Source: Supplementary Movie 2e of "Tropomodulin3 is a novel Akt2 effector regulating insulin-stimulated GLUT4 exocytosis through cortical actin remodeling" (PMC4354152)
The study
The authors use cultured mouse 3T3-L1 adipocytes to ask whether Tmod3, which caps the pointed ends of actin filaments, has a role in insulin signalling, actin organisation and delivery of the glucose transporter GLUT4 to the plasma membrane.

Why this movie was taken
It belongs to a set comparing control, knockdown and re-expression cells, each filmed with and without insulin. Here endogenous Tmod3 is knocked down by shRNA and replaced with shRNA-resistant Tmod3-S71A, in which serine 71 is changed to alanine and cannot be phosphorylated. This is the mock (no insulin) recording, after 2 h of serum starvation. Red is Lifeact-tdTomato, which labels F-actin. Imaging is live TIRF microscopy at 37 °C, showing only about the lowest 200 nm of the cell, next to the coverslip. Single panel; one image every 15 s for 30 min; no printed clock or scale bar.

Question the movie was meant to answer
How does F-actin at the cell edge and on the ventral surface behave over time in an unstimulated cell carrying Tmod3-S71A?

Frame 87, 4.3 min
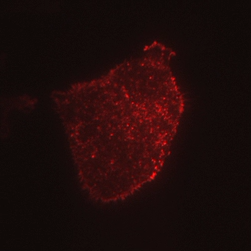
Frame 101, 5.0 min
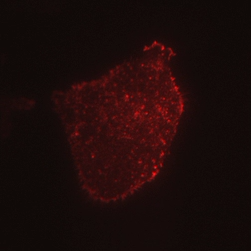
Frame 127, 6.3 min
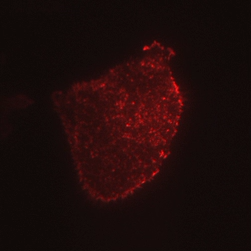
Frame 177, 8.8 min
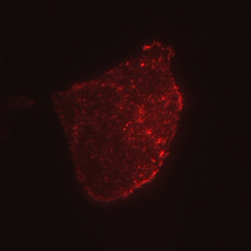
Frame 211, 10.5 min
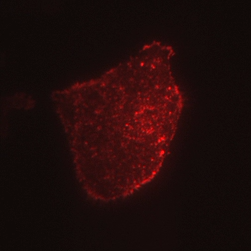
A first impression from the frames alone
One isolated cortical site assembles F-actin repeatedly and ends as a small loop. The cell shows a discrete Lifeact punctum here at 4.3-8.5 min, again at 13.0-13.5 min, and again from about 22.2 min. By 28.3 min it is brighter than its surroundings, and by 30.0 min it is a faint loop. Allowing for the cell's slow drift, I see these episodes at nearly the same point. The notes follow only the first and last episodes, so the link is new. Surrounding puncta are sparse, so chance coincidence is less likely here than in the crowded central zone. I infer a lasting platform (adhesion, flat clathrin plaque or caveolar cluster) that nucleates actin in bursts. Caveola-rich rings with associated F-actin have been reported in adipocytes, a possible explanation for the final loop that the notes do not consider.

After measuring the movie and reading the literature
One actin spot flickers at a fixed place
In one resting fat cell, a small actin spot on the underside brightens and dims several times at the same place over half an hour without ever clearly going out, and in all five cells filmed without an actin-blocking drug other spots return to old places more often than nearby shifted places predict.

What is missing comes first. The film has one colour, so neither the identity of the spot nor a change in its height can be tested. The spot also fails a strict 'off' test: none of 121 images falls below the quiet level of 0.125 contrast. It is safer to say that it brightens and dims than that it is built anew each time.

The place is real. After removing repeated frames and correcting about 3.5 pixels of drift, the spot returns to within about a pixel for 30 min, while in raw coordinates it moves with the cell. Its bright stretches are 2.25-11, 13-13.75, 15.5-16.25, 18-18.5 and 19.25-30 min, with amplitude falling from 43 grey levels to 4-8 between them. The number of stretches is ordinary; 5-33% of equally crowded pixels match it. The share of time bright, 60%, is not: 0 of 3,111 such pixels reach it. Whole-cell brightness does not explain the changes. The 'loop' at the end is an elongated blob with a ring score below the random median.

Is the place one of many? In this cell 195 of 311 new spots that follow a strict quiet minute reuse an earlier place (0.63), against 0.42, at most 0.49, for positions shifted by 5-10 pixels. The excess also appears in S71A with insulin (44 of 72), control (12 of 30), knockdown (19 of 43) and S71D (10 of 27), each above all 100 shifted controls. That is 5 of 5 cells without Latrunculin B, one cell per condition, so no condition can be compared with another. Sites as persistent and as variable as this one occur in only 2 of the 5 other movies. Under Latrunculin B the strict test finds 0 of 4, too few to be decisive. A faint fixed texture does persist there, and it gives reuse at a lower threshold, so some place memory may be passive.

The best reading is a lasting local structure whose actin signal waxes and wanes. The nearest precedent I opened is clathrin hot spots and actin-dependent plaques in Swiss 3T3 cells (PMC2731173), which that paper links to persistent clathrin structures in primary adipocytes; related work is in checks. That link, and any nucleating platform, is inferred. What remains new is modest: a half-hour Lifeact record of one such place in an adipocyte. The source paper shows stills and averages only (Fig. 5; Supplementary Figs 4 and 5). Two-colour imaging with clathrin, paxillin or cavin plus a membrane dye would decide.

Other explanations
1. One continuous patch with varying amount or height in the evanescent field: for, never strictly off; against a whole-cell focus change, no correlation with global brightness or contrast, but local height is untested. About 0.4; compatible with a lasting site.
2. Chance overlap of separate puncta: for, episode count matched by 5-33% of pixels; against, occupancy 0 of 3,111 and reuse in 5 of 5 cells. About 0.08.
3. Passive texture (relief or organelle shadow): for, Latrunculin B keeps fixed low-contrast texture (0.71 correlation at 25 min; reuse 0.62 vs 0.165 at the lowered threshold 0.14), and in other cells dark holes also raise pattern correlation. Against: at threshold 0.25 that movie has 4.7 spots/frame, no high-occupancy site and 0 of 4 strict reuses (with the looser off rule 0.21 of 14, control max 0.167). Four events are too few for a strong negative. About 0.1.
4. Caveolar ring: rosettes known in 3T3-L1; no closed ring measured here. About 0.08.
5. Podosome or other adhesion: spot form fits, no label. About 0.15.
6. Codec repeats, saturation, fixed camera pattern: repeats removed, saturated fraction 2e-5, spot moves with the cell. Excluded.
(1 and 3 concern the signal; 4, 5 and clathrin concern identity; they are not exclusive.)

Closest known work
Nearest: PMC2731173 (opened). Swiss 3T3 adherent surface: pits form consecutively at one location ('hot spot'), actin-dependent plaques last 271±141 s; the authors equate plaques with persistent clathrin structures in primary adipocytes. Same: fixed place, repeated events. Left as new: a Lifeact site followed 30 min in a 3T3-L1 adipocyte; link to clathrin untested.
PMC3062526 (opened): NIH-3T3, clathrin structures persisting after scission, with Lifeact recruited; events of seconds, no half-hour trace.
PMC5511353 (opened): plaques with N-WASP and F-actin; no repeated actin at one site in passages read.
PMC3416860 (opened): caveolar rosettes in 3T3-L1 mentioned; no live recurrence in passages read.
PMC3206032 (abstract only): travelling ventral F-actin waves.
PMC4050721: could not be opened.

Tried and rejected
Closed final loop: rejected. Regular oscillation: strongest period only 12% of power. Whole-cell focus or brightness: weak negative correlation. Episode count as evidence of rarity: failed. Strict off at this site: failed, 0 of 121 images. S71A-specificity: not supported, reuse exceeds controls in Scr, shTmod3 and S71D too, but one cell each allows no comparison of conditions. Transfer of this exact kind of site to all cells: failed, 2 of 5. First trace used a box that cut off the site; replaced in a check. Micrometre sizes withheld: optics and the figure bar gave no firm pixel size. Not runnable here: second label, membrane-height control, more cells.

